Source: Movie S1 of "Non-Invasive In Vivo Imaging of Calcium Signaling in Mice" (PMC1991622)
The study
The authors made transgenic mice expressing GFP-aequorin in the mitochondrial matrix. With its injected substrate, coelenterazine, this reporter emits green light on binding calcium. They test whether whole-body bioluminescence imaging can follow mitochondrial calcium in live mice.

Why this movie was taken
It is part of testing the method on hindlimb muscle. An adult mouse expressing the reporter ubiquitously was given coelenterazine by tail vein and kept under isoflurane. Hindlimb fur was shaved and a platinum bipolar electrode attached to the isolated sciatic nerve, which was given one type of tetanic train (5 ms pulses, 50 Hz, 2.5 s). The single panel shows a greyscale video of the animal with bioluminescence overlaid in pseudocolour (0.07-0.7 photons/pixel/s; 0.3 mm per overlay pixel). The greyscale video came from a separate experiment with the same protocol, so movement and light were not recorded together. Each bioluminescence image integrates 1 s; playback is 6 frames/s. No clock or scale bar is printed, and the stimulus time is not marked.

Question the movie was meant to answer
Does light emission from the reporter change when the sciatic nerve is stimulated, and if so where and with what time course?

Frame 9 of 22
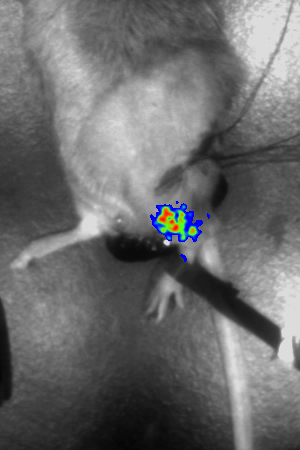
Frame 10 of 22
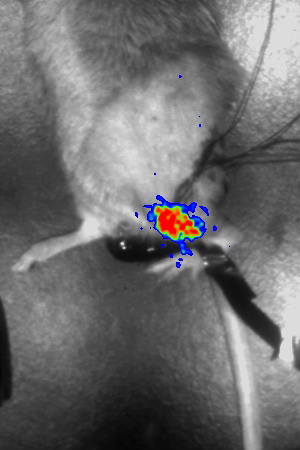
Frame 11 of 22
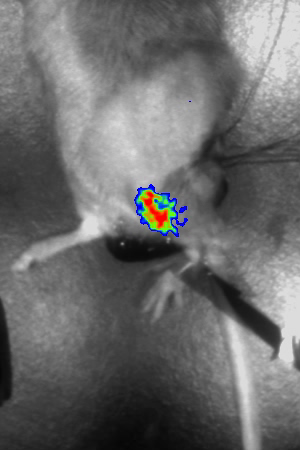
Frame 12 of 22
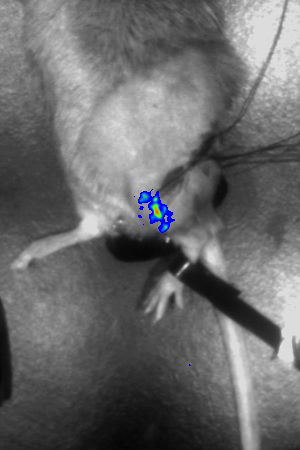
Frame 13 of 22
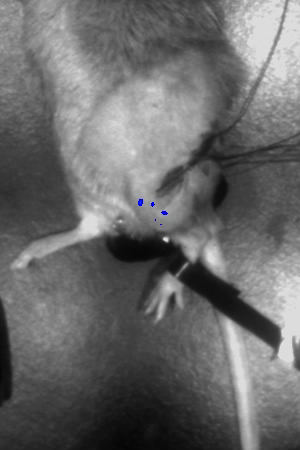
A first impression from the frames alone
Abrupt trunkward jump while near peak light: matrix calcium may stay high for about a second after the limb relaxes. In the frames, the patch keeps one centre in frames 9-10. Frame 11 is only slightly dimmer but already lies wholly at the trunkward site, where the light stays through frames 12-14. Frame 11 shows no remnant at the far edge of the old position and no double image, although a 1 s integration spanning the move at near-peak light should show both places. Inference: if the shift is recoil on relaxation, which is the likeliest cause, the limb let go at about the frame 10/11 boundary. Nearly all of frame 11's light would then come from relaxed muscle, with the fivefold fall delayed to frame 12. An onset late in frame 8 plus a 2.5 s train ends near that boundary, so the timing fits. The patch would then carry its own mechanical marker of relaxation, and matrix calcium would outlast force. This revises note 6, which put relaxation within frame 11. Established: other work reports that mitochondrial calcium can fall more slowly than cytosolic calcium. Saturation, reporter consumption and a switch of muscles remain confounds.

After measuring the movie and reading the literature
Glowing leg patch jumps while still bright
In the one nerve-stimulated leg filmed here, the glowing muscle patch shifts about 3 mm and turns between two one-second images while still bright, probably because the limb moved; the movie cannot show that the muscle had relaxed by then or that it stayed near peak glow afterwards.

What cannot be tested comes first: the movie has no force trace, stimulus mark or simultaneous video, so neither the cause of the jump nor the moment of relaxation can be shown. The evidence is one tetanus, and the one comparable still series in the paper, Figure 3A, shows no visible jump.

Stimulating the sciatic nerve raises calcium in leg-muscle mitochondria, seen as a patch of light. The first reader saw this patch jump trunkward while bright and inferred that the muscle had relaxed while its mitochondria stayed loaded.

The jump is real. The patch holds one place in frames 9 and 10, then lies about 22 display pixels (roughly 3.4 mm) away, turned by about 25 degrees. A region with 36% of frame 10's light has 1.6% of frame 11's. Synthetic frames with a 20% remnant would have been detected; 10% is not excluded. One template choice gives 15-40%, which I discount because that template is dim and clipped. Frame 11 resembles frame 10 moved and rotated (r 0.95), as expected of one muscle carried by a limb. The leg was free to move in the EMG work. Separately filmed landmarks near the incision move the matching way, though less; foot, calf and tail do not.

The timing argument fails as written. Frame 8 holds only a few photons, so a 2.3-2.5 s train ends 0.3-0.5 s inside frame 11. Simulated with the paper's mean waveform, recoil at the end of such a train left too much old-site light in every run (0 of 200 per setting). The limb therefore either moved before the train ended, or contraction lasted about 2 s.

Prolonged calcium is neither shown nor excluded. Saturation exaggerates frame 11: correction lowers its ratio to frame 10 from 0.79 to 0.60-0.70. Yet a 2.0 s train with published decay reached both the empty old site and the displayed brightness in only 0.5-1% of runs, which counts against the simplest ordinary account. Moving early in a 2.1-2.3 s train did so in up to 27%. No setting reproduces the dimmer frame 9, so this trial departs from the mean waveform and these figures are conditional.

The paper already plots light outlasting the stimulus, about a quarter of the total (Figure 3C(ii)), and slow mitochondrial decay is reported elsewhere (PMC6862566, PMC9297197). What remains new is an unremarked displacement, most probably limb movement.

Verdict: observation confirmed; limb movement likely; calcium outlasting force in this trial undetermined. The practical lesson, inferred, is that a fixed region of interest can be crossed by a moving source. Raw 40 ms photon data with simultaneous force would settle it.

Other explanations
1. Near-peak calcium for about 1 s in relaxed muscle (the first reader's reading; about 12%). For: nearly all frame 11 light is at the new site; the paper's mean decay, with a 2.0 s train, rarely reaches the displayed brightness. Against: it needs an effective train of about 2.0 s rather than 2.5 s, because frame 8 holds only a few photons; saturation correction brings frame 11/10 to 0.60-0.70, near the 0.54-0.57 expected without displayed saturation for a 2.0 s train; waveform mismatch.
2. Posture change before train end (included above, about 40%). For: fits stated timing and the empty old site. Against: the light stays put in frames 12-14, so no second move is seen at train end.
3. Switch of muscles (about 10%). For: the axis turns. Against: r 0.95 for the moved patch; published half-decay of about 0.4 s should leave a remnant.
4. Overlay or splice fault (about 5%). For: light and video were composited afterwards from separate experiments. Against: position is steady in 9-10 and in 11-12.
The greyscale cannot date relaxation: its frame 11 is a 42:58 blend of its frames 10 and 13 (R2 0.988), implying contraction continued into that frame, which is against release at the boundary, but it is another experiment.

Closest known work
Nearest, PMC1991622 (opened, source): light outlasting the train is plotted in Figure 3C(ii). Left over: the displacement of the patch in Movie S1, in one trial, with no mechanical record.
PMC6862566 (opened): mitochondrial GFP-aequorin in zebrafish muscle; mitochondrial decay slower than cytosolic, and notes motion artefacts in single-channel fluorescence. Differs: fish, spontaneous contractions, no displacement used as a relaxation marker.
PMC9297197 (opened): review; mitochondrial calcium in muscle rises fast and falls slowly. Differs: no whole-limb light.
PMC4280886 (search entry only): motion-corrected calcium imaging in myometrium.

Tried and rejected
My first preferred account, recoil at about 2.0-2.1 s with ordinary decay, was tested and weakened: 2.1 s left too much old-site light in all runs, 2.0 s rarely matched the displayed brightness. Frame 12 as template: biased. Dating relaxation from greyscale: separate experiment. Movies S2 and S3 as controls: different animals and settings; colour counts dominated by printed text. Figure 3A measured by script: not possible, judged by eye. First specks in frame 8 as onset position: too few photons.

